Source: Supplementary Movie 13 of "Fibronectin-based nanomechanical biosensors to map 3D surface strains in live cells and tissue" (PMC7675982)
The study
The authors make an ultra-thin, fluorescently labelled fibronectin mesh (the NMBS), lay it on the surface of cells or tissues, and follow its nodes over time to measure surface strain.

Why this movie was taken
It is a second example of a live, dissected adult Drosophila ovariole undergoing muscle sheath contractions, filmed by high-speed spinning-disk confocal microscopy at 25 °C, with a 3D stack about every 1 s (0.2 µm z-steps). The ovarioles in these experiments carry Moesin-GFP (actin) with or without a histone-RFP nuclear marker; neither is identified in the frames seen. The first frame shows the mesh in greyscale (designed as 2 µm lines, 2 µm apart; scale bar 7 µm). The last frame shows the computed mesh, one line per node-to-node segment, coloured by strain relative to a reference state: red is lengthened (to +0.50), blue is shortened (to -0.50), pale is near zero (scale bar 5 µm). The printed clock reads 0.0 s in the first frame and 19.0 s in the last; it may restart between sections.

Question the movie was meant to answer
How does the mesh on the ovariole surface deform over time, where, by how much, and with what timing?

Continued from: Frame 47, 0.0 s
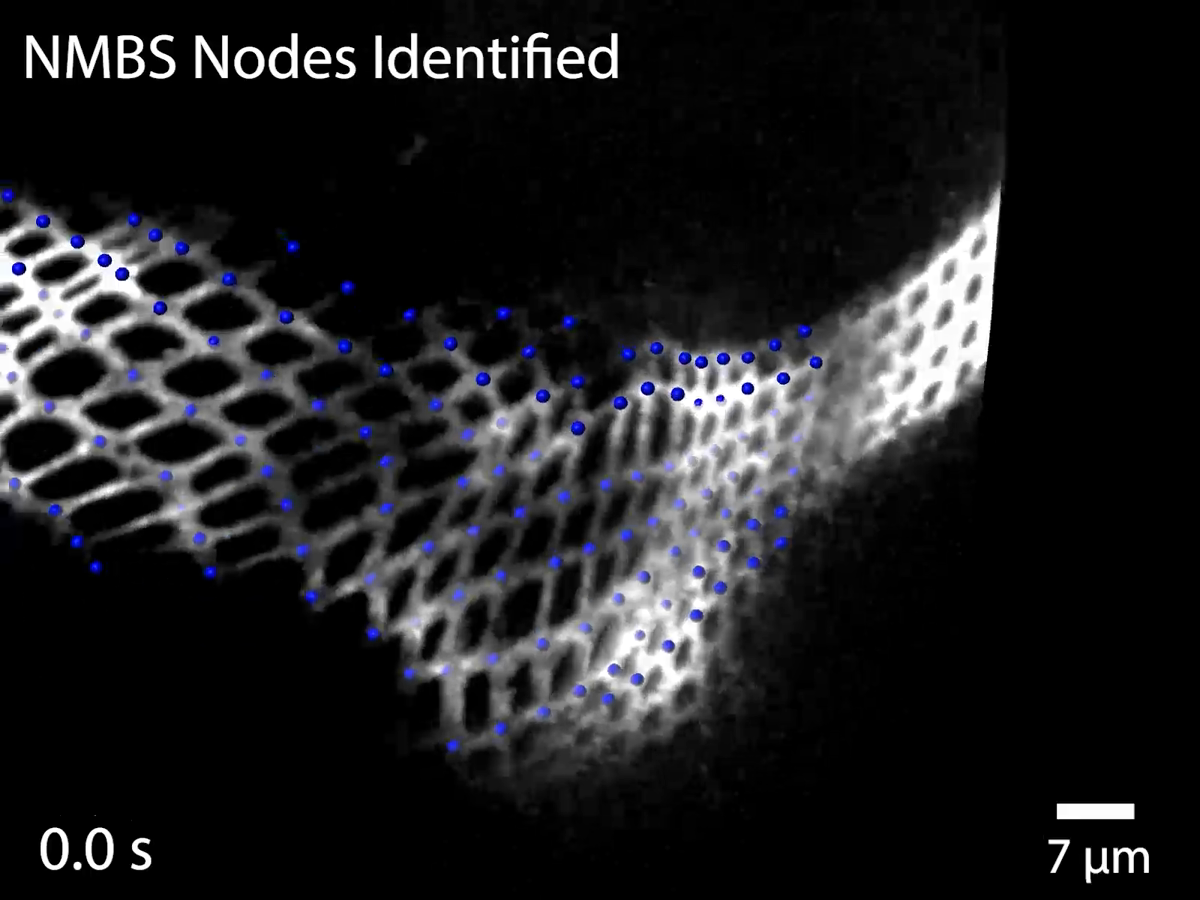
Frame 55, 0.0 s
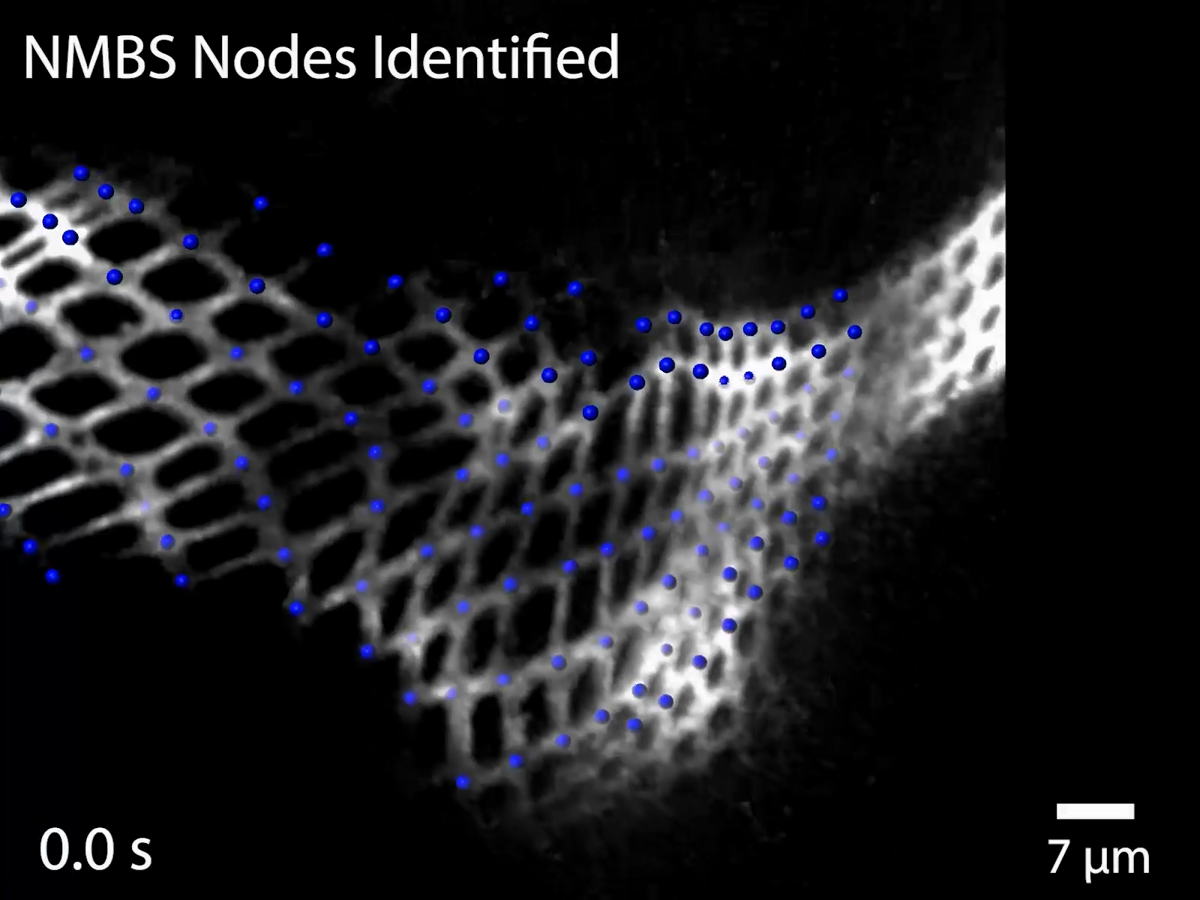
The muscle sheath is still at its starting instant. The clock stays at 0.0 s and the nodes hold their places on the mesh crossings, so the ovariole has neither contracted nor relaxed.

The surface does look larger, with node spacing up by roughly an eighth in both the narrow stretch and the bulge, along and across the tissue alike. This is the view moving closer, since the printed scale bar keeps its length while the mesh grows around it. Real sheath activity should look different: shortening along active fibres, with stretch or bulging elsewhere as the nearly incompressible egg chamber contents are displaced. Contraction should therefore be patchy and directional, and uneven changes between neighbouring segments would be better evidence of it than a uniform one. The bar has not followed the zoom within this interval, so sizes read against it are approximate.

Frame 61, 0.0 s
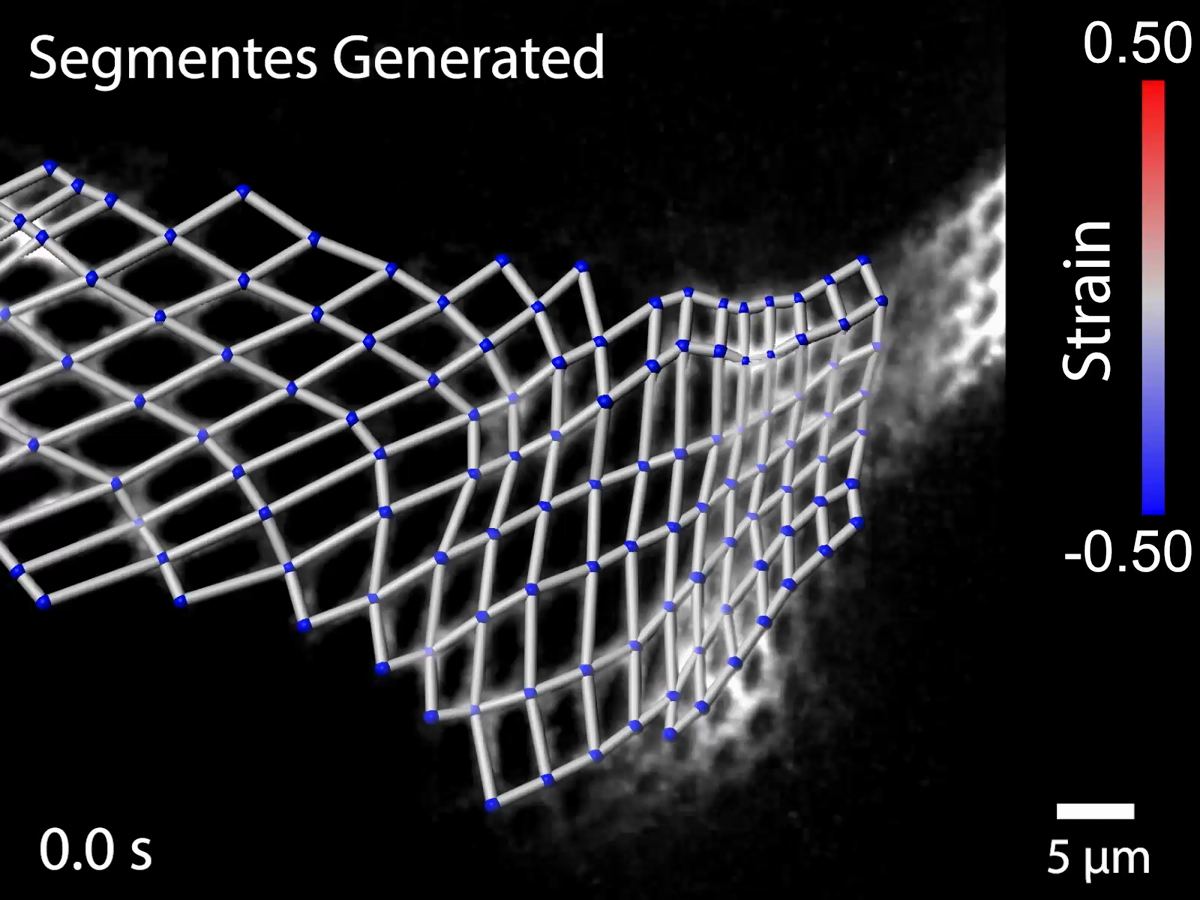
The muscle sheath is still at its starting instant: the clock reads 0.0 s and the surface only looks larger as the view moves in. Segments now link neighbouring nodes, and all are uniformly pale, although they are long in the open part of the narrow stretch and short on the bulge's far flank. This moment is therefore probably the zero-strain reference, so the unevenness from transfer, draping or existing tension is set aside.

That choice shapes the physiology we can read. If the sheath was partly contracted here, its relaxation will register as stretch, so positive strain need not mean active pulling. The order and rhythm of change will say more than the sign. In the short flank segments, a small node-placement error would also produce a large apparent strain.

The bar, unchanged in length, is now labelled 5 µm, so the printed scale follows the zoom in a step, and distances remain approximate.

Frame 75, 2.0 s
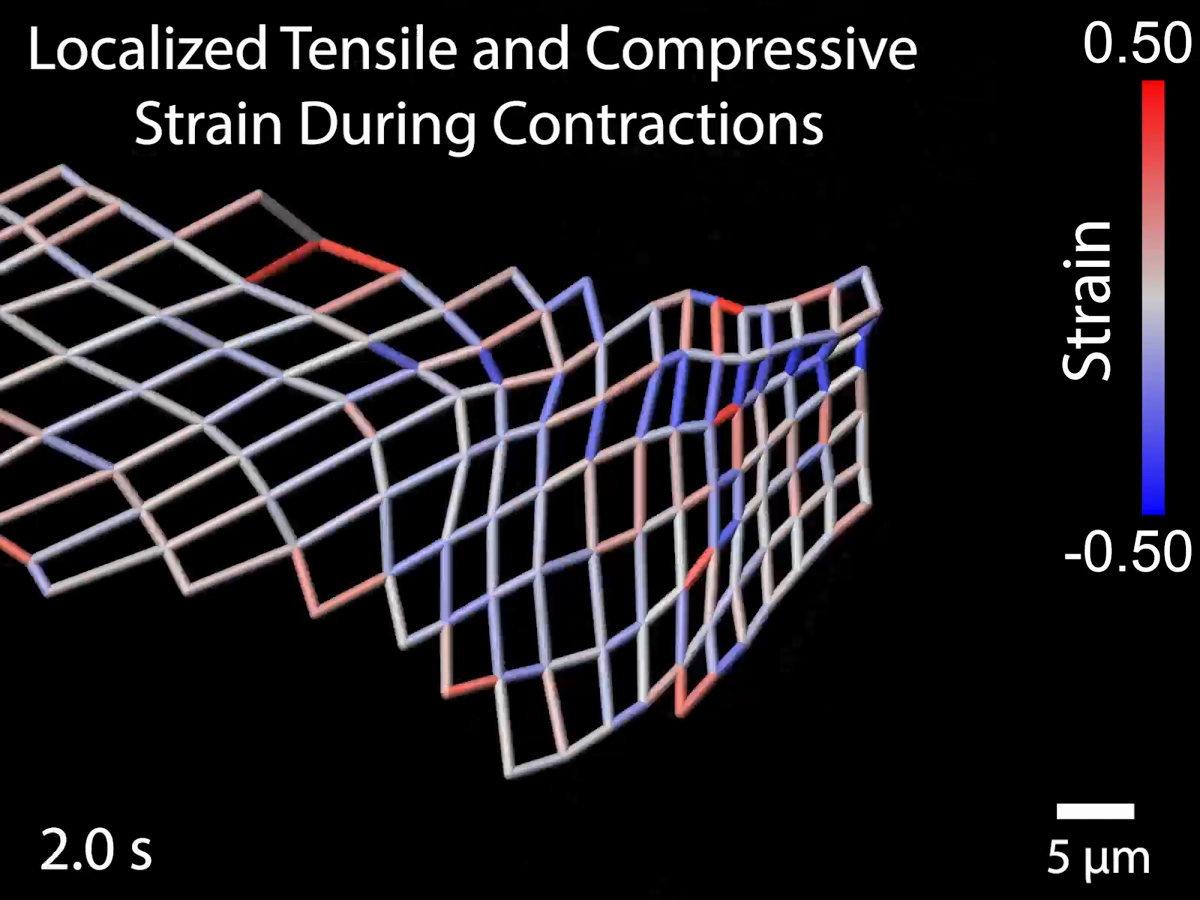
The ovariole surface has begun to deform, and by 2.0 s a coherent contraction-like pattern appears. At 1.0 s, strain is scattered: several crosswise segments along the bulge's upper margin and near the junction lengthen, while much of the narrow stretch stays near zero. One second later the lower part of the bulge has shifted about 1.4 µm toward the upper margin, while the rows at that margin have hardly moved. Between them, a row of neighbouring crosswise segments just inside the upper margin shortens, many by about 0.2 to 0.4.

Because neighbours shorten together and in one direction, tissue movement is more likely than tracking error. Sheath fibres are probably contracting, here or nearby, although a fold forming at that row could also bring nodes together. In other work ovariole fibres all circle the tube (PMC1526757), but the tube's axis is not visible, so I cannot say that these crosswise segments follow the fibres. The earlier stretch may be passive pulling by active muscle nearby, but two time points cannot establish that order.

Isolated strong stretches at the narrow stretch's margin and on the steep flank are less trustworthy, especially with the fibronectin image now hidden. Most remaining segments change modestly, so the strain is patchy rather than uniform.

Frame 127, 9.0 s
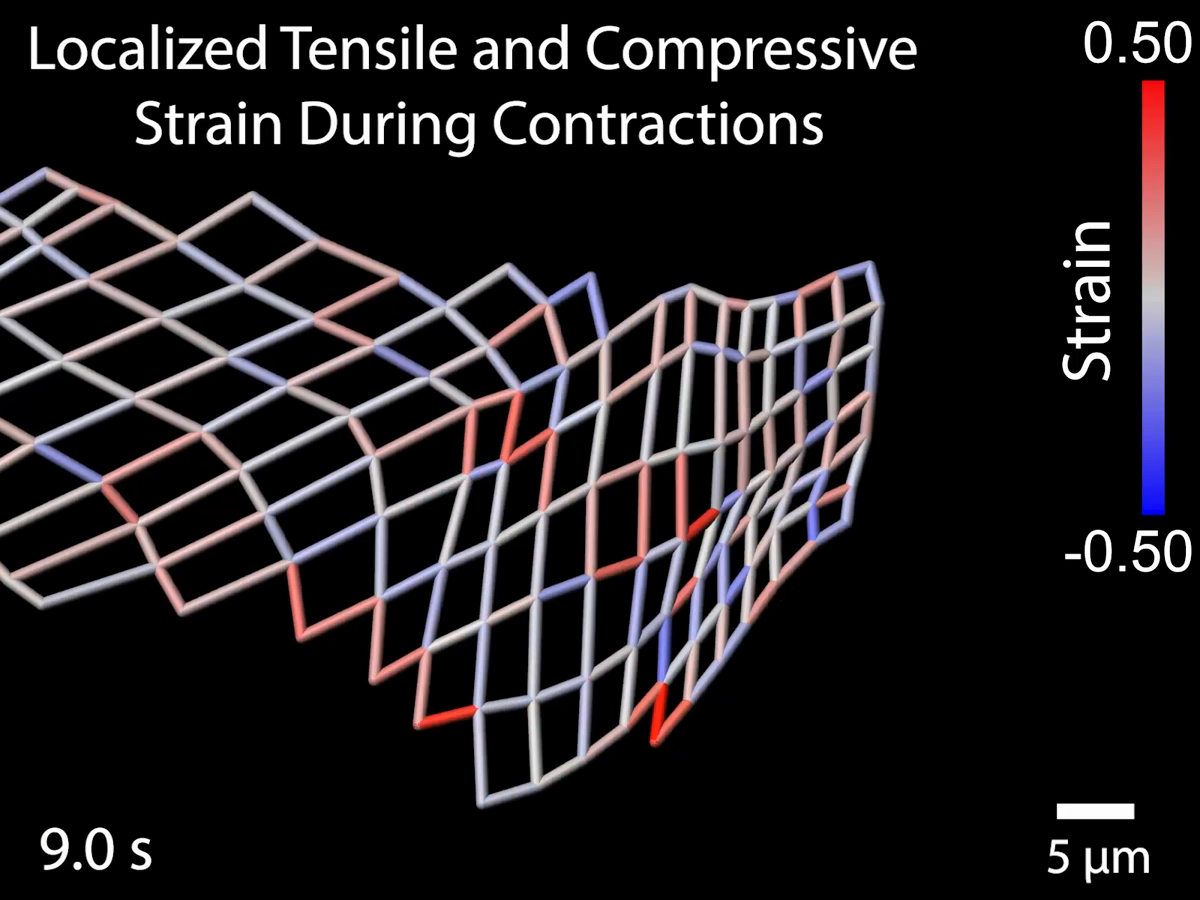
The ovariole surface is now deforming in repeated beats, as expected from a rhythmically contracting sheath. The row of crosswise segments inside the bulge's upper margin shortens at 2.0 s and again at 6.0 s, each time because the lower part shifts more than 1 µm toward that margin while the margin stays put. One second later the order is reversed: the lower part has returned, the upper margin is displaced by almost 2 µm in the same direction, and crosswise segments over much of the bulge are stretched, most strongly toward its far edge. Strain is milder at 4.0-5.0 s, except for several far-flank segments still strongly stretched at 4.0 s, and again, though uneven, at 8.0-9.0 s. Two repeats suggest a period near 4 s, or 15 beats a minute. That is close to the mean of 12.5 a minute reported for ovarioles inside the ovary, and faster than the 2.9 a minute for isolated ones (PMC1526757). One stack per second could still miss faster beats.

The reversal and return argue against a lasting fold or random tracking error. Sheath muscle probably shifts the surface as a pulse that reaches the upper margin after the lower part. Movement during a stack could also create or exaggerate such bands. The narrow stretch strains less, so it may be mostly carried along. Several lower-margin segments stay stretched throughout, suggesting slow drift or poor edge tracking rather than beating.

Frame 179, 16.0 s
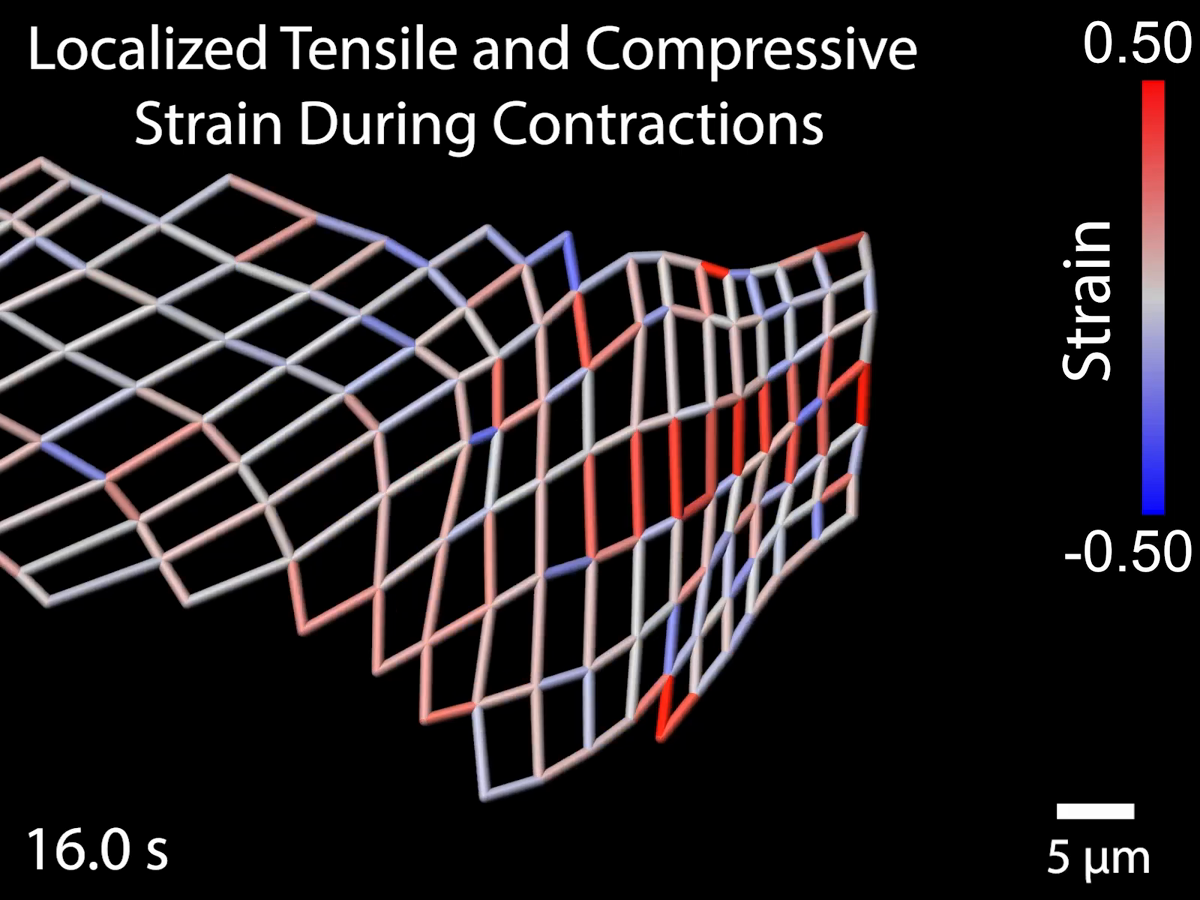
The sheath-covered surface keeps beating, but the shortened band has changed place and the displacement lasts longer. At 10.0 s and again at 14.0 s, neighbouring crosswise segments in the lower half of the bulge shorten as the part below them shifts about 1 µm or more toward the upper margin and the rest stays put. With the shortenings at 2.0 and 6.0 s, this strengthens the apparent 4 s rhythm. The band marks the border between tissue that has already moved and tissue that has not. After 10.0 s it fades because the upper side catches up: at 11.0-12.0 s both sides sit 1 to 2 µm displaced with only mild strain over most of the bulge, and both return by about 13.0-14.0 s. The row inside the upper margin, shortened in earlier beats, now shortens little.

A contraction may be crossing the bulge and lasting longer than before. However, each stack scans depth over time, so a small timing mismatch with the beat could move the apparent border across this sloping surface.

Both sides are displaced again at 15.0 s. By 16.0 s the lower part has largely returned while the upper side has not, and one middle row is strongly stretched between them, continuing onto the far flank. The narrow stretch shifts by up to about 1.5 µm beside the junction and about half a micrometre farther away, with little strain, so it is probably carried along.

One of the lower-margin segments near the junction shortens with these beats, so not all of that margin's stretch is drift or poor tracking.

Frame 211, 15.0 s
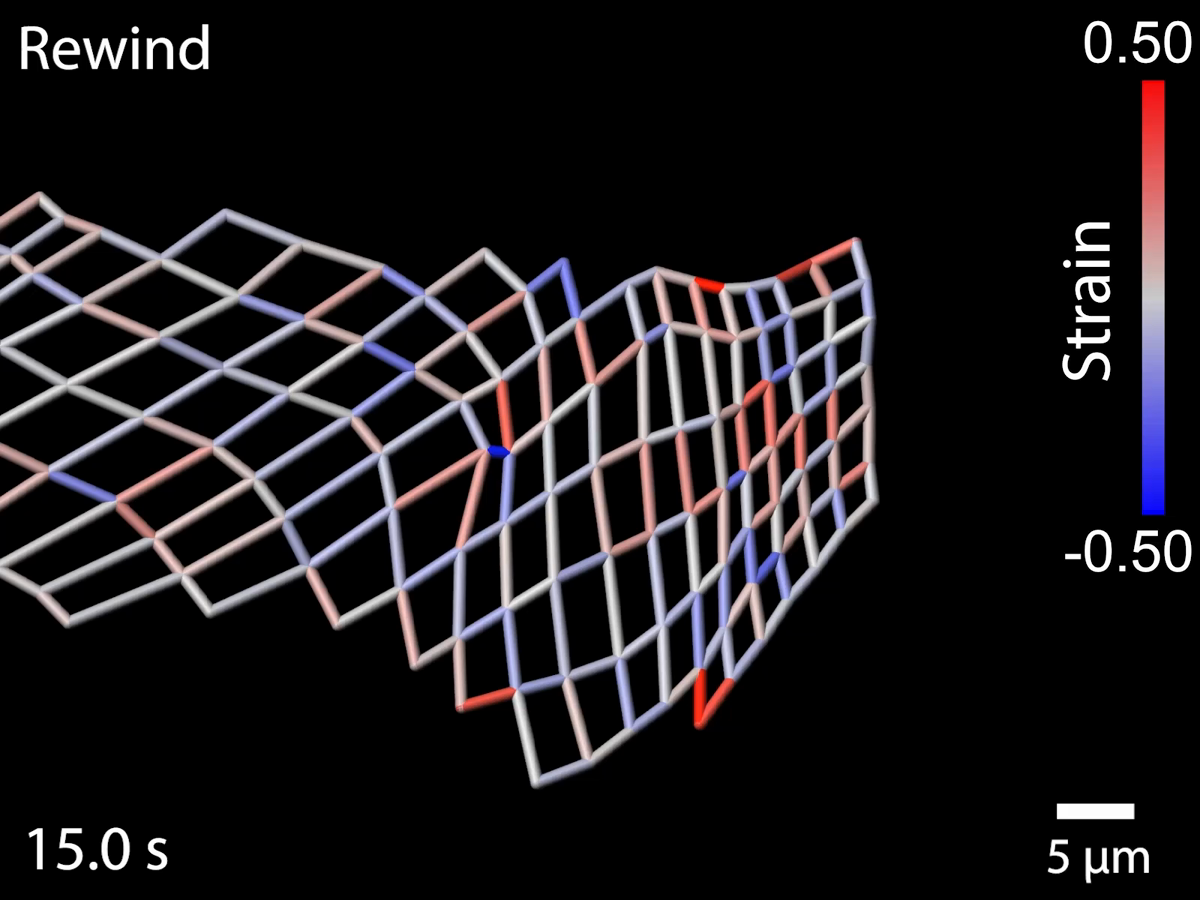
The ovariole delivers another beat on schedule, and more of the bulge takes part. After the strong middle-row stretch at 16.0 s, the surface returns almost to its starting position at 17.0 s, with milder strain. By 18.0 s the lower part has shifted nearly 2 µm toward the upper margin, tissue nearer that margin about 1 µm and the margin itself hardly at all. Crosswise segments over much of the bulge therefore shorten together, moderately rather than in one intense band. This fits the shortenings at 2, 6, 10 and 14 s, and probably reflects a contraction caught while passing through more of the surface, or a scan meeting another phase of the beat.

The 15.0 s state is reached by rewinding, so it is not a new relaxation. Its middle rows are only mildly stretched, between the 14.0 s shortening and the 16.0 s peak. That peak comes two seconds after shortening, not one as in earlier beats, so the duration of the displaced state varies, or the beat is slowly slipping against the one-second sampling.

The narrow stretch still strains little, except at its upper margin, where a few segments lengthen sharply at 18.0 s. The edge node involved also jumped at 2.0 s, so tracking error is more likely than local pulling.

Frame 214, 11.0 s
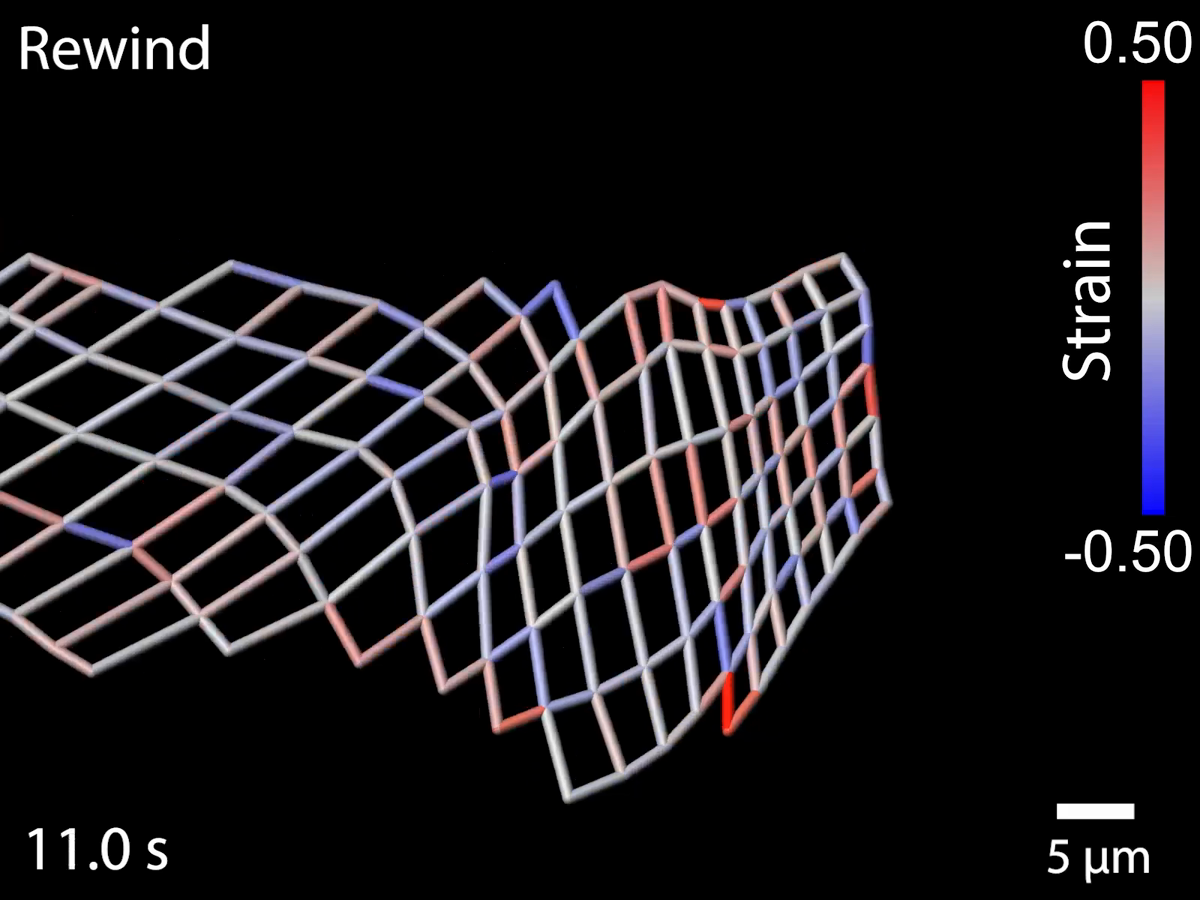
The ovariole does not beat anew here; the stored recording runs backward while the view also begins to turn, so its physiology must be read from 11.0 s forward to 15.0 s. In that order, the surface is mildly strained at 11.0 s. By 12.0 s neighbouring segments along the lower margin at the junction and bulge lengthen, then most ease by 13.0 s, ahead of the 14.0 s shortening. Mild overall strain at 11.0 s does not mean that the sheath has released: in the still view of the first playback, both sides of the bulge are displaced by 1 to 2 µm at 11.0 and 12.0 s and swing back only at 13.0-14.0 s. The lower-margin stretch at 12.0 s therefore occurs while the surface is held out, probably where that margin is pulled by the displaced bulge.

The mesh slides sideways during the rewind mainly because the view turns. In the still view the narrow stretch moves only about 0.5 to 1.5 µm over these seconds, most beside the junction, with little segment strain, so passive carriage remains likely. At 15.0 s one tiny junction segment is nearly fully shortened beside a strongly stretched one; a local fold or misplaced node is likelier than isolated muscle contraction.

